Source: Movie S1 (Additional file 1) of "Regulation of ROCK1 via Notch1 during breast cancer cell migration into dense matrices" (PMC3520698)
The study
The authors make collagen gels as dense as radiographically dense human breast tissue, seed MTLn3 rat mammary adenocarcinoma cells on top, and study how matrix density affects cell behaviour and gene expression, also using inhibitors of contractility, proteases and histone deacetylases.

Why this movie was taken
To watch one living tumour cell in high-density matrix (rat tail type I collagen, 20 mg/cm³). No drug is mentioned for this movie, so the cell is probably untreated. Single panel, greyscale differential interference contrast (DIC); no fluorescent marker, so bright and dark shading is optical relief, not a signal. The matrix consists of collagen fibrils. 15 s per frame, 164 frames, about 41 min; no printed clock. Scale bar 10 µm.

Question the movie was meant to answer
How do the cell's shape, contents and position change over time relative to the surrounding collagen fibrils?

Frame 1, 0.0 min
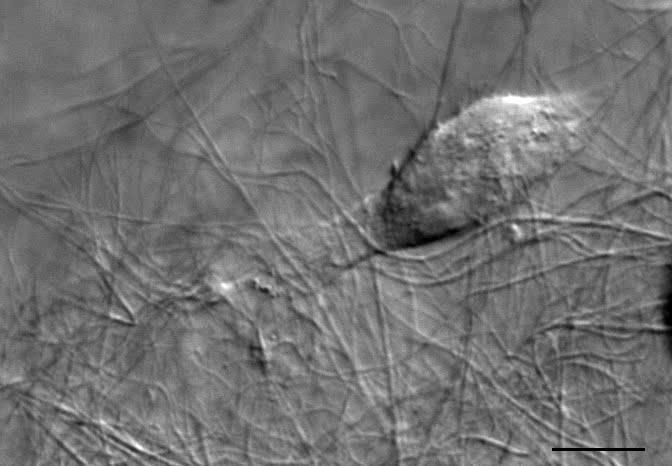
A single MTLn3 mammary carcinoma cell lies wedged among type I collagen fibrils in a matrix as dense as radiographically dense breast tissue. Cells like this generally grip collagen through integrins, push out protrusions by actin polymerisation and pull with actomyosin. Fibrils therefore serve as footholds, tracks and obstacles, and pores narrower than the cell must be squeezed through, widened by pulling or cut open by proteases. The movie asks which of these the cell manages in 41 minutes: whether it travels, reshapes, moves its contents or drags the fibrils.

At the start the cell is already polarised in shape, a spindle roughly 26 µm long and 12 µm wide, with a granular interior that is probably vesicles and other organelles; no nucleus is clearly outlined. Its blunter end meets crossing fibrils, and a thin strand continues beyond it, either a slender protrusion or a fibril under tension. Thick fibrils curve along one flank and a straight one crosses the opposite edge, so the cell is in close contact with the network. Farther out, fibrils converge on a small dense spot, which might mark traction or simply a tangle left by gel assembly. One frame cannot show which end leads or whether the cell is pulling.

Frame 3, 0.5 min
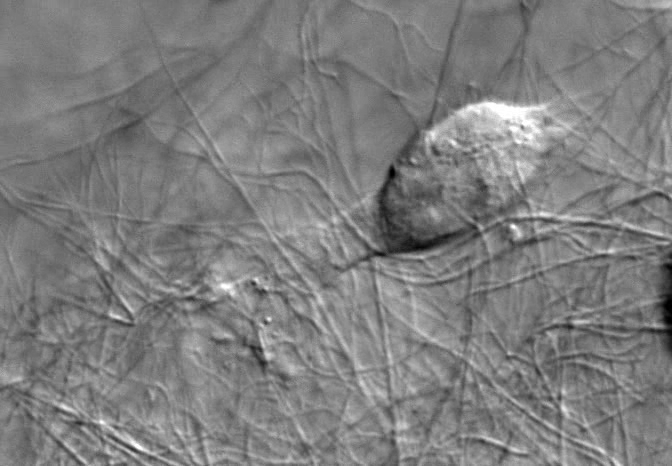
The cell is drawing in its far end, opposite the blunt end that meets the crossing fibrils. In half a minute that broad end pulls back by about 3 µm and narrows to a thin, concave taper, and fibrils it had overlapped become clearer. The blunt end stays in place but grows rounder, and its flank swells out to meet a small spike that had stood off the surface. The cell has become shorter and plumper, not moved as a whole.

Several µm per minute is fast, and suits release of adhesions followed by actomyosin contraction, probably squeezing cytoplasm toward the blunt end; the granules regroup in the same interval. The remaining taper may be a tail still attached to collagen. A slight focus shift could exaggerate the change, but the outline itself has altered. The thick flanking fibrils barely move, so any pull is too small, or the matrix too stiff, to displace them visibly. This hints that the blunt end is the front, though it has not advanced.

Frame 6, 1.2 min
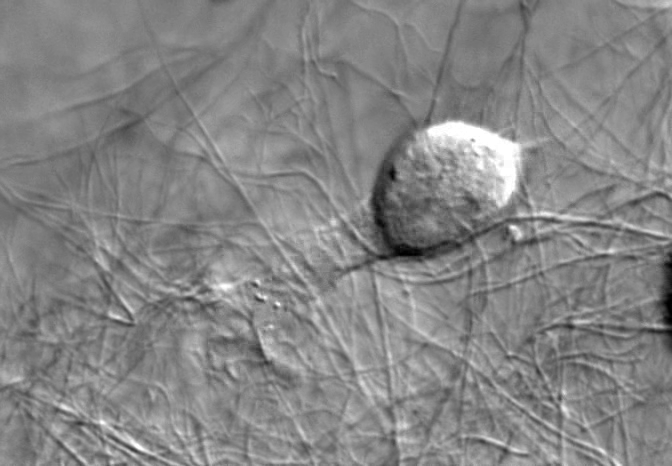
The cell finishes pulling in its tapered rear and rounds up into a plump ovoid. Over 45 s the taper collapses steadily by roughly 5 µm, leaving fine strands reaching into the collagen. These are probably retraction fibres, membrane tethers still attached where the cell body has let go. The blunt end swells only slightly, so the cell is mostly rounding up in place, and at about 19 by 15 µm it is not yet a sphere. Actomyosin tension in the cortex, no longer opposed by rear adhesions, would do this; the stronger relief fits a thicker body, and the granules spread through it as the cytoplasm is reshaped. Mitotic rounding is usually slower, and no blebs suggest apoptosis.

The thick flanking fibrils again hold still, while finer ones near the lost rear look rearranged, though some may simply be uncovered.

The dense spot beyond the blunt end may not be just a collagen tangle, as noted earlier: small granules beside it change places and nearby outlines shift. A faint grainy veil leads toward it, possibly a thin forward protrusion of this cell, or part of another.

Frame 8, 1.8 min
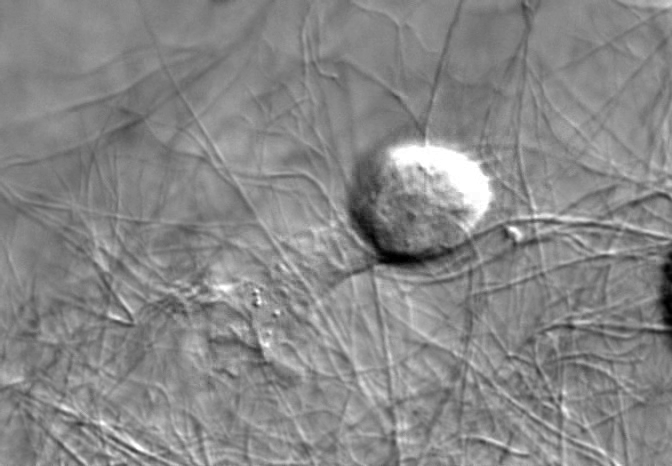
The cell body now moves forward as a whole, toward the blunt end and the faint grainy veil beyond it. Front and rear both shift by roughly a fifth of a cell diameter, so this is translocation, and the previous note's "rounding up in place" looks like its prelude. The motion is uneven: a small shift in the first 15 s, then a larger jump as the fine rear tether fades from view. That fits tension held by the last rear adhesions and suddenly released, with actomyosin contraction probably hauling the body toward anchorage ahead. Passive recoil would look similar.

The thick flanking fibrils stay put while the cell slides along them, and fibrils behind it are uncovered, so they act as a fixed track. A thinner fibril that meets the opposite flank is less rigid: it follows the cell, and has been drawn forward by nearly 1 µm since the start, so some collagen is still attached or is being pushed. The strand ahead remains attached and the small granules near the dense spot keep shifting, which strengthens the idea that the veil is this cell's thin forward protrusion, though continuity is not proven.

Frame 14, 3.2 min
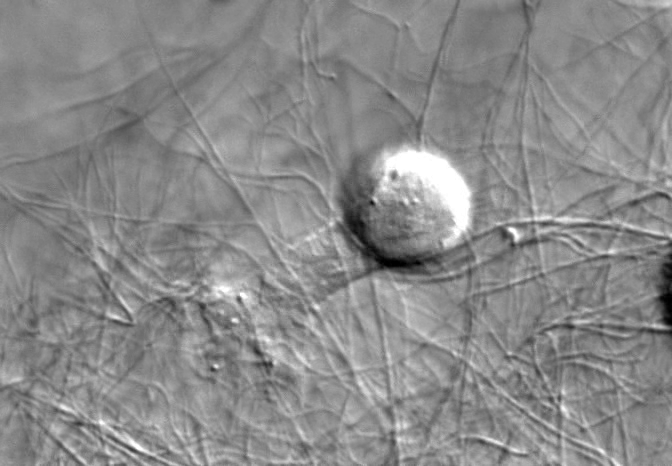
The cell's quick forward haul slows to a creep as its body rounds up into a sphere behind what now looks like a real forward protrusion. Most of the rear's advance comes in the first 15 s and then tapers off. The front gains much less, so the body becomes more spherical. That fits tension left by the rear's release being spent, with cortical actomyosin and steady pulling probably sustaining the slower movement.

Between the body and the dense spot, a thin, tapered band gains clear edges, and the edge that had looked like a lone strand straightens as its border. This supports the veil belonging to this cell and suggests a lamella held taut between the body and collagen anchorage; a focus change could add some of the clarity. Granules beyond it spread away from the body, mainly in the last 30 s, probably vesicles carried by motors or cytoplasmic flow. The thick flanking fibrils again barely move, so they still resist the load, while the thinner fibril on the opposite flank ends about 1.3 µm forward of its starting position and stops moving as the cell slows. The cell is therefore probably loading this fibril directly.

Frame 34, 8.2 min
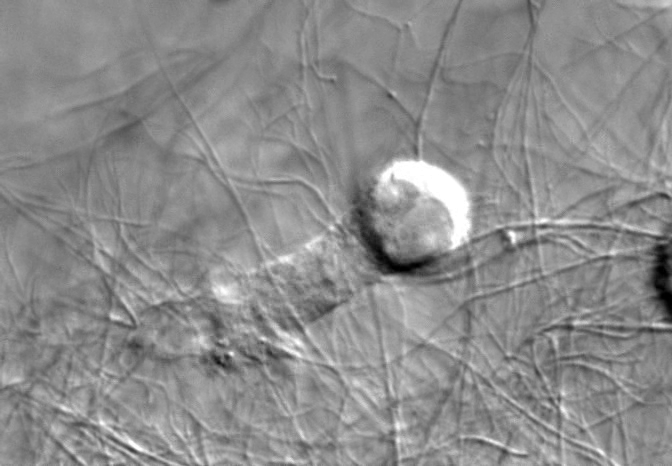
The cell now probably moves cytoplasm rather than its whole body: the rounded rear drains forward through the lamella. The body shrinks by about 15% in diameter while barely advancing, and the connecting band fills with granular material and gains thickness. Late on, the band's thickest part lies away from the body, as if a slug of cytoplasm were passing along it. Cortical actomyosin in the body could drive this flow as pressure, although a focus change could account for some of the shrinkage.

Inside the body, a smooth, granule-free region emerges on the rear side from about 5.8 min, probably the nucleus. Being large and stiff, it would be expected to lag.

Beyond the dense spot, the granules gather into a tighter cluster, and from about 6.5 min a smooth lobe spreads past them, probably an actin-rich leading edge. The filling band strengthens the case that body and front are one cell. The thick flanking fibrils still hold.

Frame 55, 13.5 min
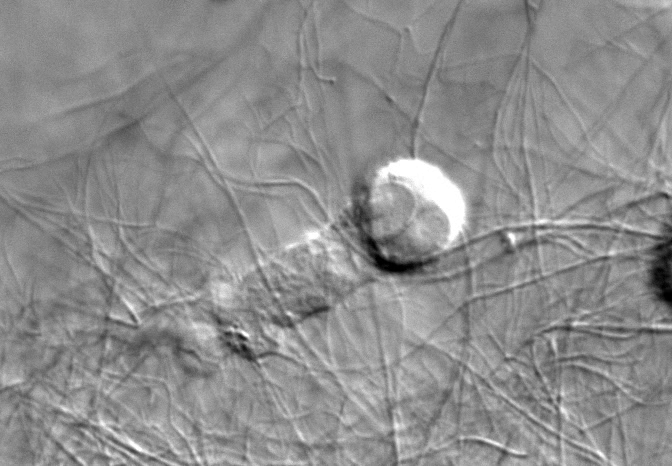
The cell stalls and now draws its front back instead of advancing its body. The rounded body keeps nearly the same diameter and barely moves, so the draining suggested earlier has largely stopped. Beyond the band, the granule cluster shifts toward the body by about a fifth of its diameter, mostly after 11 min, and packs tighter. The smooth lobe loses its spread outline and becomes a folded ridge, with nearby fibrils easier to see. Failed adhesion and actomyosin pulling would explain this, though focus may exaggerate it. The band stays granular and gains a blunter far end, as if cytoplasm is collecting there.

Inside the body, a second smooth, round compartment emerges on the front side, sharply bordered from about 10 min. My earlier reading of one lagging nucleus is therefore less secure: the pair could be a lobed nucleus, two nuclei, or a nucleus beside a vacuole.

The thick fibrils hold still, but a fine strand by the granules becomes distinctly curved, perhaps tugged by the retracting front.

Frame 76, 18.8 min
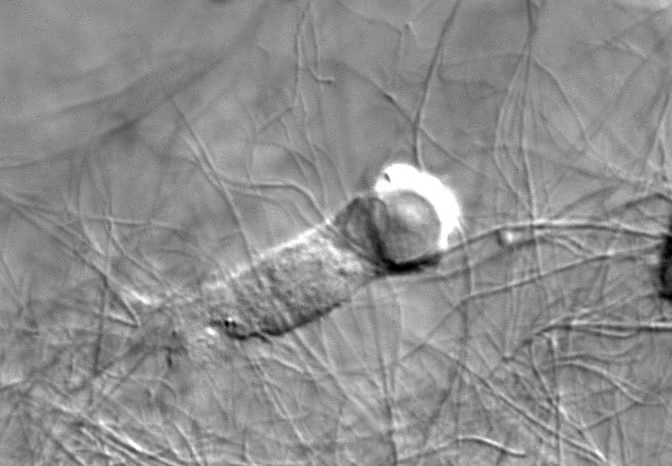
The cell resumes transferring its contents forward, now apparently including a large compartment. Mostly between 15 and 18 min, the front-side smooth compartment slides out of the rounded body by most of its own diameter and lodges in the neck where the body joins the band, while the rear one stays behind and looks rounder. The dark crease between them suggests an hourglass-shaped nucleus entering a constriction between flanking fibrils, though two nuclei, or a nucleus beside a vacuole, remain possible. Cortical actomyosin pushing from behind or pulling from the front could drive this.

The body shrinks modestly and its rear surface becomes bumpy, then notched, probably membrane wrinkling as volume leaves. The band meanwhile fills into a broad, sharply bordered granular column that joins the granule cluster by about 16 min, strongly supporting one continuous cell. The folded ridge beyond fades, so the front consolidates rather than exploring. The thick fibrils still hold, so the cell deforms more visibly than its matrix.

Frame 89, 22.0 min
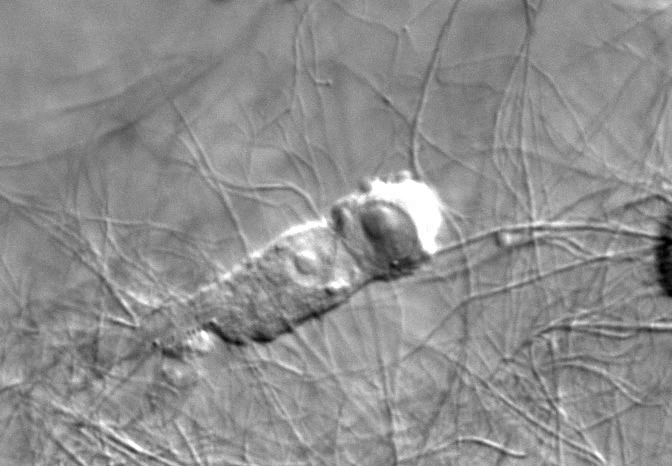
The cell now appears to be passing its nucleus through the neck and into the forward column. From about 20.5 min a small round body, surrounded by a smooth, granule-poor zone, emerges just ahead of the neck and moves forward by about its own diameter. It looks like a nucleolus inside a nucleus, though a large vacuole is possible. This supports the earlier idea of a nucleus squeezing through a constriction, and makes the still-large rear compartment harder to identify: it could be a trailing nuclear lobe, a second nucleus or a vacuole.

The rear body follows, shrinking and edging forward, while its compartment becomes more oval. Small knobs roughen its surface, mostly after 21 min, probably excess membrane folding as volume leaves, or small blebs under cortical pressure. The granular column widens and extends past its former blunt tip, so contractility behind and anchorage ahead are probably working together. The thick fibrils still hold, giving no visible sign that the cell is widening its passage.

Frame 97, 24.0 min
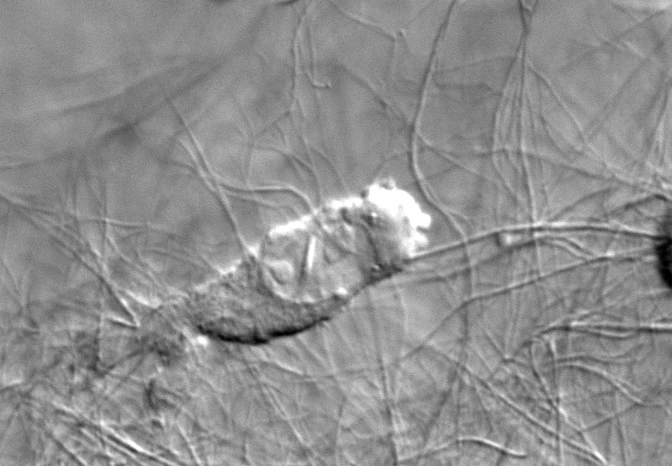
The cell brings most of its nucleus through the neck, and the rear body collapses behind it. In the column, a smooth oval with a clear curved border expands around the nucleolus-like body, while the rear compartment loses its thick, domed relief by about 23 min, shrinks, and is no longer distinct at 24 min. One gaining as the other empties favours a single hourglass-shaped nucleus over two nuclei or a vacuole, though its rear boundary is still unclear.

A sharp crease sharpens inside the oval and moves forward with the nucleolus-like body, so it is probably a fold in the nuclear envelope rather than an overlying fibril. Squeezing could buckle the envelope this way.

The waist smooths out as the rear shrinks into a knobbly cap, probably excess membrane or small blebs, uncovering collagen behind. The far tip advances only slightly, so contents are moving more than the front. The thick fibrils hold, suggesting the nucleus yielded more than its surroundings.

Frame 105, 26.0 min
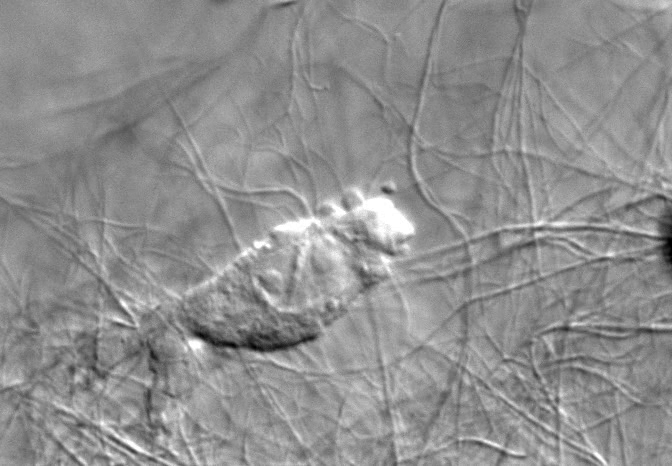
The cell now appears to have its whole nucleus inside the forward part and is tearing its rear free of the collagen. A border closes round the back of the nuclear oval, and granular cytoplasm separates it from the rear cap, strengthening the single-nucleus reading. A second round body becomes clear behind the crease, probably another nucleolus carried through with the trailing part of the nucleus. The nucleus creeps forward by only about a tenth of its length, with its crease intact, so the fast squeeze is over and any fold has not relaxed.

The rear is still pulling on its surroundings. A fibril curving close past the cap is drawn forward by about 0.4 µm until roughly 25.3 min, then reverses and starts to spring back while the cap keeps withdrawing. That is what release of a loaded rear attachment would look like, with actomyosin tension as the probable source. The cap meanwhile shrinks to a smooth knob beside a notched shoulder, mostly from 24.8 min. One small sphere stays close to its place as the cap withdraws from it, and two more stand out along that flank by 26 min: either blebs or membrane left on collagen.

The front thickens and blunts as it receives the contents. Beyond it, a beaded strand lengthens among the granules, possibly a new thin protrusion, though focus has also shifted slightly. The thickest flanking fibrils show no clear pull.

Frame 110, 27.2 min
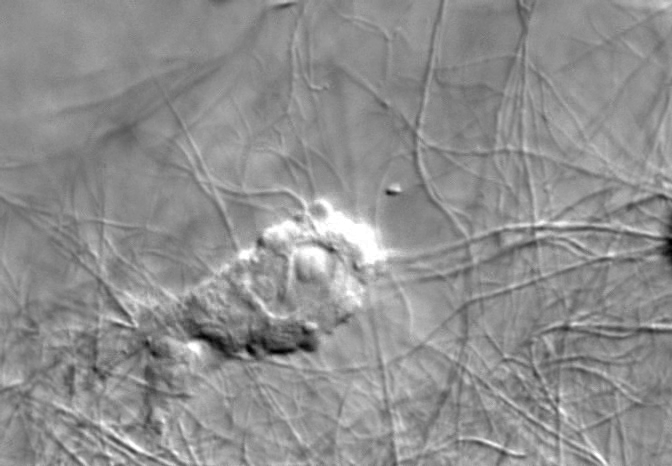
The cell reels in its rear against a nucleus that moves much less. The trailing knob spreads into a cap and withdraws by roughly 4 µm, mostly after 26.2 min, until it is pressed around the back of the nucleus. The nuclear front advances by only about 1 µm, so the rear is catching up, probably through actomyosin contraction as the last adhesions release. The round body behind the crease crowds closer to it and looks more domed, while the one that led through the neck fades from view; compression or a focus change could explain both.

The fibril curving past the rear springs back by a further 0.7 µm, away from the cell, as the cap speeds up. This strengthens the reading of a released rear attachment, since the matrix gives back some of the deformation the cell had imposed.

Two of the flank spheres merge back into the cap by about 26.5 min, behaving like blebs; the third stays behind, fully separate, and is probably membrane left on collagen.

From about 26.5 min, a different curved fibril can be followed onto the cell, in line with the groove between cap and nucleus, making it a candidate for part of the constriction. The forward flank turns lumpy, perhaps from cortical contraction or incoming volume. Ahead of the cell, smooth relief replaces some granules, possibly a small new protrusion, but the main front gains little. The thickest fibrils hold.

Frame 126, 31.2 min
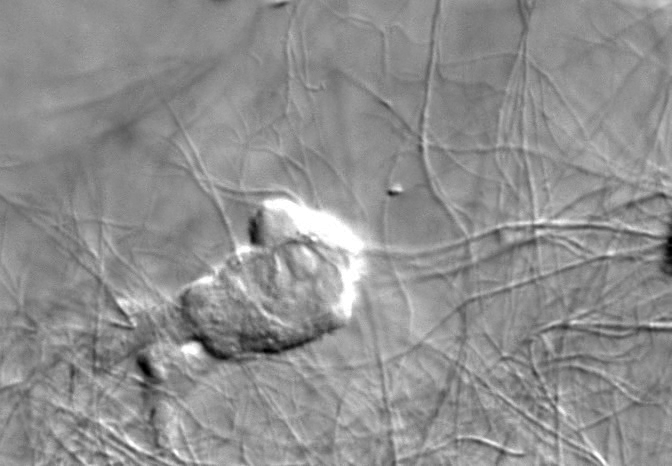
The cell is blebbing at its rear while its main front stays put, which suggests high cortical tension. A round bulge swells from the rear cap by 28.0 min. By 28.5 min it has subsided and a second has emerged on the other side of the curved fibril, which now looks as if it indents the cap. Both flatten into lumps within about a minute. Membrane probably detaches from the cortex under actomyosin-driven pressure, then actin rebuilds beneath it and pulls it back. From 30.5 min a broader, smooth lobe grows sideways from the cap as the cap's trailing margin draws in, so some cytoplasm may be diverted sideways rather than passed forward.

The crease and the round body behind it shift slightly forward, while the nuclear front border barely moves. A second furrow and a flatter dome on that body suggest continued deformation, though focus may contribute.

Ahead, a smooth protrusion gains a sharp lobed edge and lengthens among the fibrils, mainly after 30 min, supporting the new-protrusion reading. The separated sphere remains behind. The fibril freed from the rear keeps straightening away from the cell, another 0.7 µm but more slowly than just after release, as a viscoelastic network would relax; the thickest fibrils hold.

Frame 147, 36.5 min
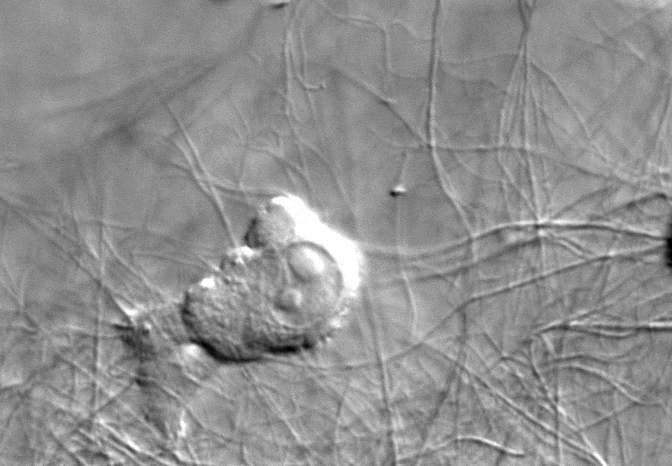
The cell's nucleus becomes rounder after the squeeze but probably stays partly divided. The crease loses its sharp relief by about 33 min, and from 34 min a smooth, nearly round border encloses two distinct round bodies, probably nucleoli. Just ahead, where the crease lay, a smaller smooth compartment with its own curved border stands out between about 33 and 35 min, and a faint line remains there at 36.5 min. The fold may therefore have opened into a cleft between two nuclear lobes, although a vacuole beside the nucleus would look similar. Elastic recoil of lamina and chromatin would explain the rounding, with focus adding some clarity; fibrosarcoma nuclei leaving narrow pores also recoil and round up (PMC6627020).

Cortical pressure persists. The rear's sideways lobe shrinks to a ruffled remnant around 33 min, swells again, shrinks, and is round once more at 36.5 min, so it is repeated blebbing rather than lasting sideways flow. Small knobs also roughen the flank, but the body hardly advances.

Ahead, the sharp-edged protrusion flattens into a grainy veil across the fibrils, probably a spreading lamella. Behind, a fine fibril bowed toward the cell straightens away from it, carrying the separated sphere slightly along, and the thicker fibril freed earlier recoils by another 1 µm. Waning rear traction and slow relaxation of the network could explain both, and the sphere does seem collagen-bound.

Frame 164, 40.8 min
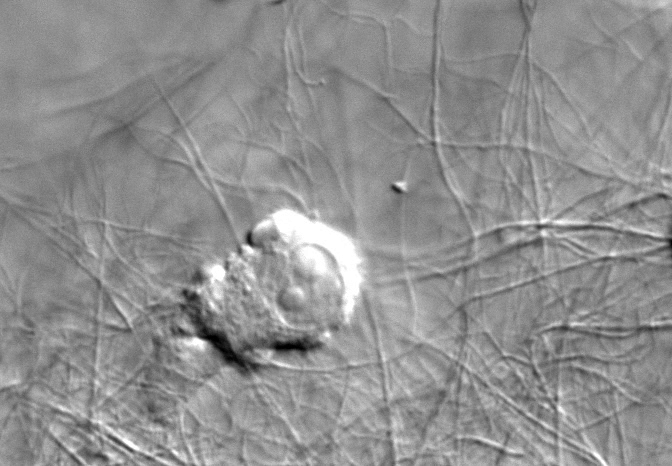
The cell withdraws its forward anchorage instead of following it. Granules at the far end of its leading protrusion move back by about 5 µm, half the length of the rounded nucleus, fastest from 37 to 39 min, and then merge into the front of the body. The fibrils that meet in a V at this site keep their positions and stay visible after the dark cell material has left them, so the protrusion probably let go of the collagen and was reeled in by actomyosin without dragging it. The adjoining lamella thins to a faint veil, though focus shift may add to this.

The rear edge barely moves and the rear lobe collapses by about 37.5 min, then small bulges return near 39.5 min and at the end, so cortical pressure persists without net advance. Both nucleoli stay clear, but the curved border ahead of them sharpens between 37 and 39 min, outlining an oval compartment that suggests a remaining nuclear lobe, or a vacuole, so shape recovery may be incomplete.

Behind the cell, the fibril freed from the rear recoils by a further 0.6 µm, for about 3 µm since it was released, and the sphere shifts with its fine fibril. The thickest flanking fibrils still hold. Over 41 min the cell has reshaped, relocated its contents and advanced its body, pulling and then releasing thinner fibrils on the way.

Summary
The MTLn3 cell moves through dense collagen by anchoring ahead and transferring its contents past a constriction. It begins as a spindle, withdraws its rear by about 1.2 min, slips forward and is a sphere by 3.2 min, with a thin lamella ahead. From about 4 to 8 min cytoplasm fills this lamella, then the cell stalls until about 13.5 min. Between 15 and 24 min the cell apparently passes its nucleus through a narrow neck, while the front becomes a broad granular column and the rear collapses. At about 25.3 min a fibril pulled by the rear springs back, the rear is reeled in by 27 min, and it then blebs repeatedly. From 34 min the nucleus is rounder, with two probable nucleoli. After 37 min the forward anchorage lets go and retracts.

Actomyosin contraction and adhesion turnover probably drive these steps, but neither was imaged. The body's centre ends roughly 25 µm from its start, about one initial cell length, averaging 0.6 µm/min. Much of this is rear contents catching up with a protrusion already in place; the body hardly advances after about 27 min.

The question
The movie answers this partly. Shape and position are clear: spindle (0 min), sphere (3.2), body plus column (18.8), compact blebbing cell (27.2) and rounded cell displaced along the fibrils (40.8). Contents clearly move forward, although calling the smooth compartment a nucleus rests on shape alone.

The collagen yields unevenly. The thickest flanking fibrils shift by about 1 µm or less, while thinner ones beside the neck are displaced by about 2 µm, mostly toward the cell or in its direction of travel. A fibril first meeting the upper flank is drawn forward by about 1.3 µm in the first 3 min and again up to 25.3 min; near the cell it then recoils by about 3 µm. The cell therefore passes a mostly fixed scaffold while pulling on, and releasing, parts of it. Focus drift, one optical plane and one cell prevent measuring force, detecting proteolysis or generalising.

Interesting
The nucleus apparently squeezes through as an hourglass, creases (27.2 min) and becomes rounder within about ten minutes, but a second curved border ahead of it (38–39 min) suggests a lobe that never fully rejoined. Recoil and rounding after a pore are known in fibrosarcoma cells (PMC6627020), and nuclei can fold deeply round slender obstacles, including collagen fibres (PMC9376816). I am fairly confident of the shape change, less of the nuclear identity. Labelled histone and lamin, imaged in three dimensions with lamin A/C depleted, would test it.

The rear fibril reverses direction just before the cap's fastest withdrawal. This could mean that a loaded rear attachment was holding the cell back. The pull and recoil are clear; the adhesion is inferred. Labelled integrin or paxillin with tracked fibrils, and local cutting of the fibril, would test it.

Blebs recur at the rear and flank from about 25 min, while the front uses a flat lamella. One cell may combine pressure-driven and adhesive modes. Blebbing is clear; its role in propulsion is a guess. Labelled actin and myosin, with blebbistatin or local myosin activation, would test it.

A small sphere separates from the rear and stays in the collagen (27.2 and 40.8 min), later moving slightly with a fine fibril. It could be a membrane-bound fragment left by an adhesion. Separation is likely; composition is unknown. A membrane dye, integrin label and correlative electron microscopy would identify it.

